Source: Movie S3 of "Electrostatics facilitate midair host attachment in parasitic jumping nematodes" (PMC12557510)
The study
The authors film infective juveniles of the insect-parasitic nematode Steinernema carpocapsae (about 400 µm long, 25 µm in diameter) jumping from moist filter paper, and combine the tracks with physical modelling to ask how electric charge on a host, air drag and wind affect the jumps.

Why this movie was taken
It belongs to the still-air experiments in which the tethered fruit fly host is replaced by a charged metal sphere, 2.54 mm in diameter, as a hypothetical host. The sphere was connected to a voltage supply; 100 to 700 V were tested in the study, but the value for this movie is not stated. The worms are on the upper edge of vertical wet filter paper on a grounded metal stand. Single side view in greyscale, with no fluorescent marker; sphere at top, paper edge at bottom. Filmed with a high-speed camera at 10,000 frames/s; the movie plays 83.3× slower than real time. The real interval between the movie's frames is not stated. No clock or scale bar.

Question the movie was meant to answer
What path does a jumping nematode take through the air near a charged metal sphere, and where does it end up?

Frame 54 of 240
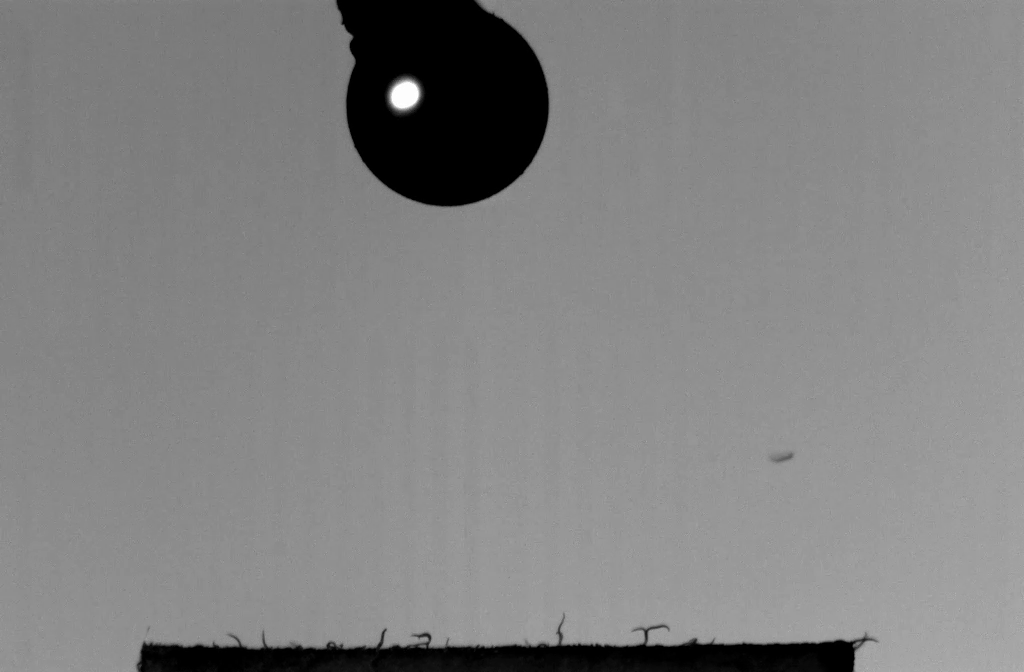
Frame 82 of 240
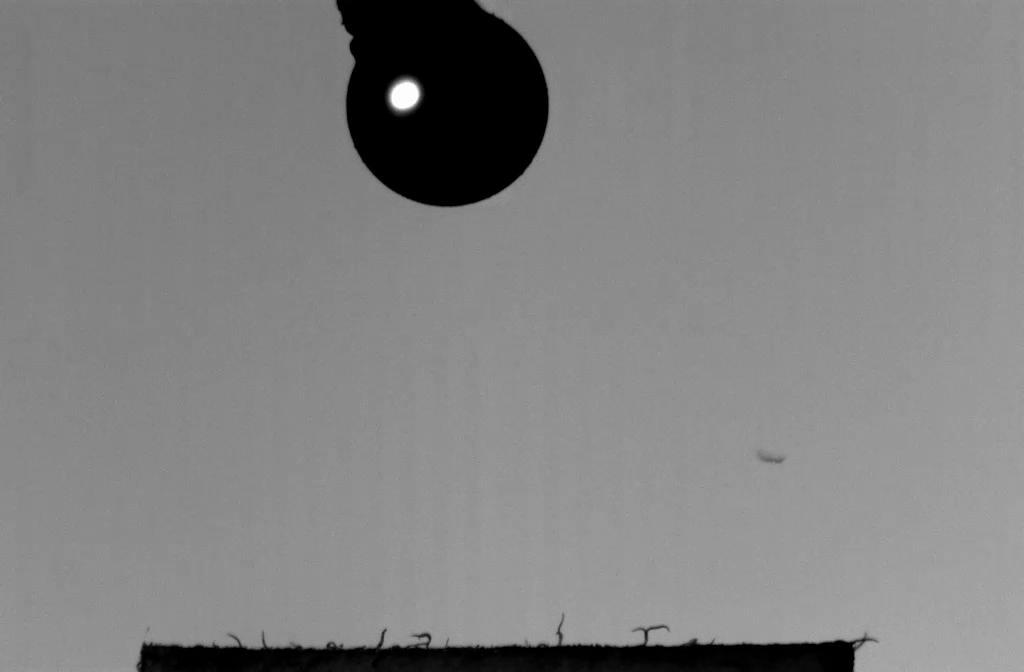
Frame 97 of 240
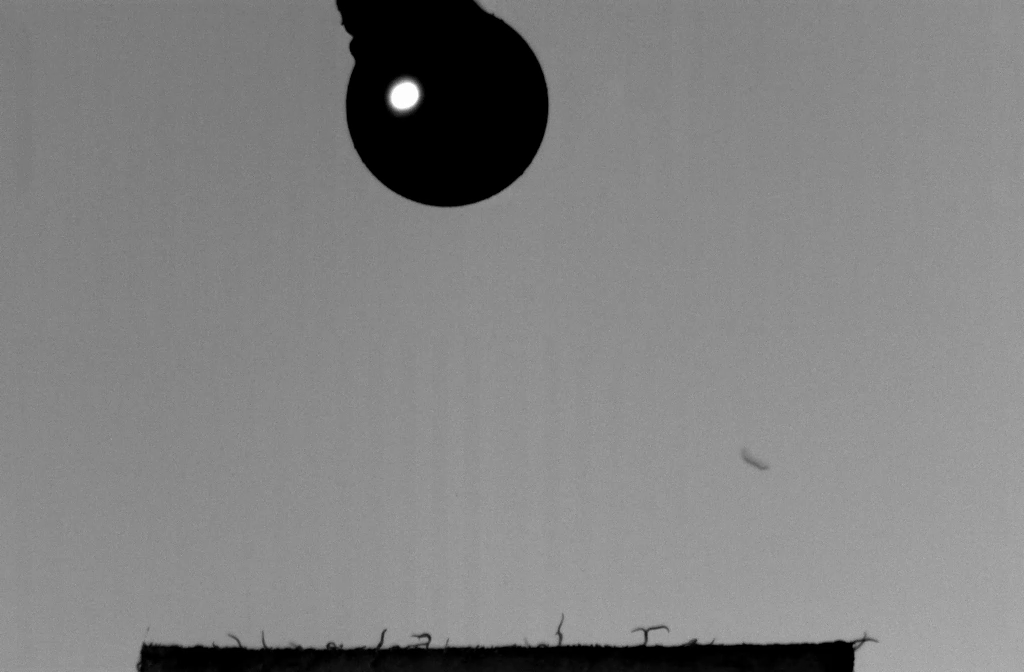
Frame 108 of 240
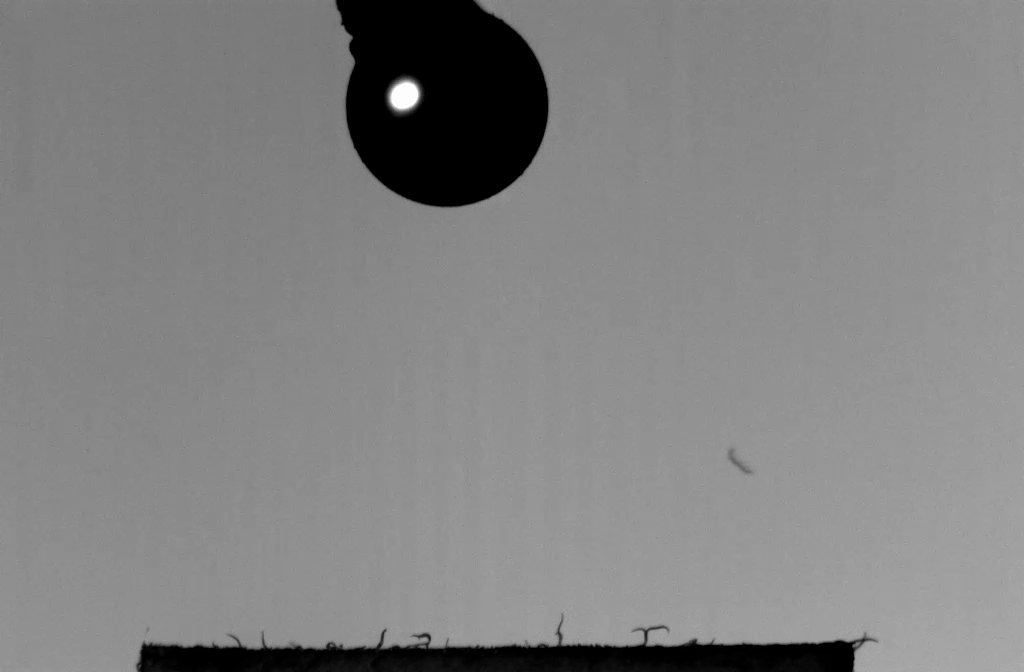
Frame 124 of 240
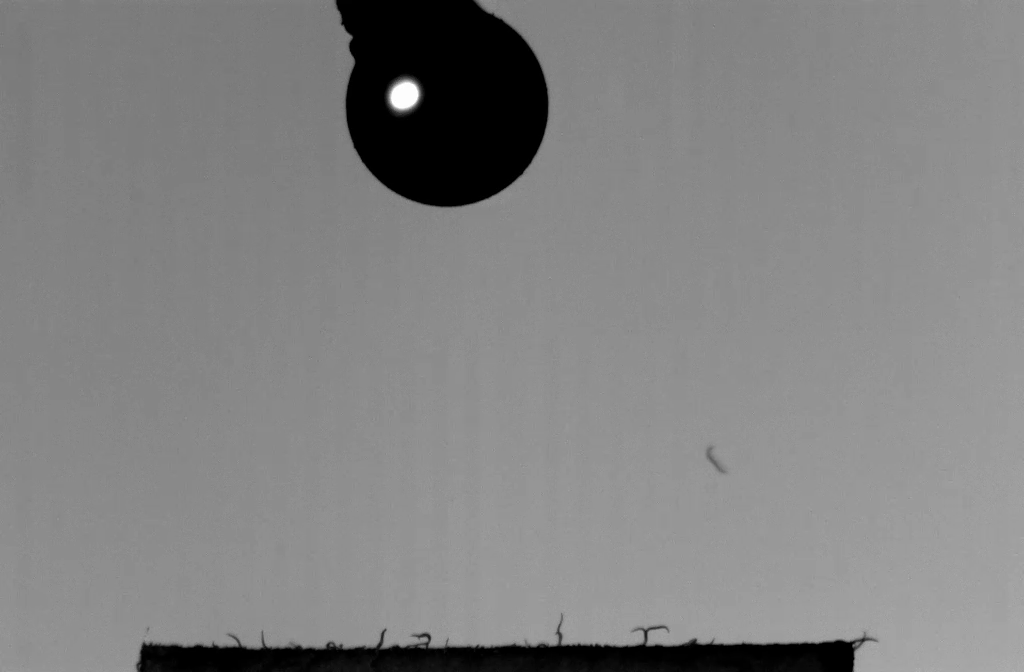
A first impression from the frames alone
A jump that had missed is reversed in mid-air, lifted above its own launch peak and landed on the charged sphere. Seen: the worm leaves at about 30° away from the sphere and stalls roughly three sphere radii to the side. It turns inward at frames 59–63, stays nearly level, passes its launch peak near frame 142, then climbs ever more steeply to contact at about frame 236. Established: drag can stop sideways motion but not reverse it, and a passive worm in still air can only sink. Inference: electrical attraction supplies the return and extra height, so a charged host's capture range is much wider than its body. The jump then only has to free the worm from the water film and does not have to be aimed.

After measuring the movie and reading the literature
Charged sphere pulls back a missed worm jump
In this movie one tiny worm that jumped away from a charged metal ball stopped about 4 mm to the side, reversed in mid-air and was lifted onto the ball; the source paper already plots what looks like the same track and explains such tracks by electrical attraction.

What could not be tested comes first. No opened movie shows the metal sphere at 0 V, this movie's voltage is not stated, no tracer was used, and only sequences that reached the host were captured. One landed worm cannot show how wide a host's capture range is; the paper obtains that by simulation.

What is seen is clear. The worm leaves at about 28 degrees above horizontal, away from the sphere. It stops at frame 58, 4.24 mm to the side of the sphere's centre (3.3 radii) and 4.42 mm below it. It then moves inward, sinks 0.09 mm until frame 110, regains its launch peak at frame 142 and climbs ever faster to touch the underside at frame 236, where it stays. Blur shows some motion in depth. The same stall, dip and climb occurs in 2 of 3 charged-host jumps (this one and S2; S1 right lands directly) and in 0 of 1 grounded-host jump, which only sinks.

Still air can stop a worm but cannot return or lift it. A charge attracted to the sphere, with image charge, drag and gravity, fits frames 46-233 to 15 µm; without charge the misfit is 763 µm. Electrical attraction is therefore the best explanation, about 95% likely. How the worm was charged was not tested here.

Some measurements disagree with the paper's numbers. My fit needs a drag radius of 52-54 µm, and fixing it at the paper's 97 µm raises the misfit to 197 µm. My charge, about 0.07 pC if the voltage was 700 V, is below the paper's 700 V sphere points. A fit begun near launch is poor, 96 µm. A heavier worm than assumed, non-linear drag at launch or hidden depth could be involved. These limit the charge value, not the fact of attraction.

None of this is new. SI Fig. S4b plots a 700 V track with the same start, turn and landing, almost certainly this worm. The text says that worms heading the opposite way were pulled in and landed, and that worms need not predict their jump precisely. Fig. 2C finds 1 of 19 landing without charge. The paper's own fitted curve departs visibly from this track's return, a modelling detail.

The body also ends nearly parallel to the field, but a torque model fits worse than steady rotation, S2's body hardly turns on its return, and the grounded worm rotates too. The observation is real, mostly explained as the reader said, and already in the paper.

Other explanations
1. Draught or thermal plume: about 3%. For: no tracer. Against: it would have to reverse, lift and accelerate the worm to over 0.25 m/s toward the sphere; the grounded-fly worm drifts only about 50 px sideways while falling about 450 px, though that is a different recording.
2. Gliding or steering by a tilted body: under 1% as the cause of the climb. Tilted worms do drift sideways (S1 left, Fig. S2c), but drag in still air cannot lift. Orientation-dependent drag improves the fit only from 15.1 to 14.6 µm in 2D and to 12.6 in 3D.
3. Depth projection: under 1%. Depth motion exists, but the height gain is vertical in the image and ends in attachment.
4. Polarisation force on an uncharged worm: possible contribution, not fitted; unlikely as the main force at 4 mm since a net charge alone fits the return.
5. Reversed or repeated frames: none repeated; the order launch, flight, attachment is natural.

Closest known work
PMC12557510 (opened; source paper): same movie, apparently the same track, same explanation and same ecological conclusion. Nothing is left as new except wording: it does not state in words that the worm ends above its launch peak, but its plots show it.
PMC7616434 (opened in passages): ticks passively pulled across air gaps, against gravity, onto charged hosts or electrodes by induced charge separation. Same principle; ticks do not jump and no mid-air reversal appears in the passages read.
PMC8329732 (search listing only, not opened): S. carpocapsae jump kinematics.
The C. elegans and bumblebee paper (source ref. 33) was not found by my search and not read.

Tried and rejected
Orientation-dependent drag as the cause of the level return: negligible gain. Field-aligning torque: worse than steady rotation. No-charge flight: 763 µm misfit. Fit from near launch: 96 µm rms. Return fit with the paper's 97 µm drag radius: 197 µm rms. Other frame intervals: worse. First trajectory script gave no output. First automatic tracking of S1 and S2 locked onto fly legs and paper and was discarded, redone from hand-placed starts. My earlier suggestion that the paper's misfit comes from fitting fast launch and slow return with one linear drag is kept only as a possibility.

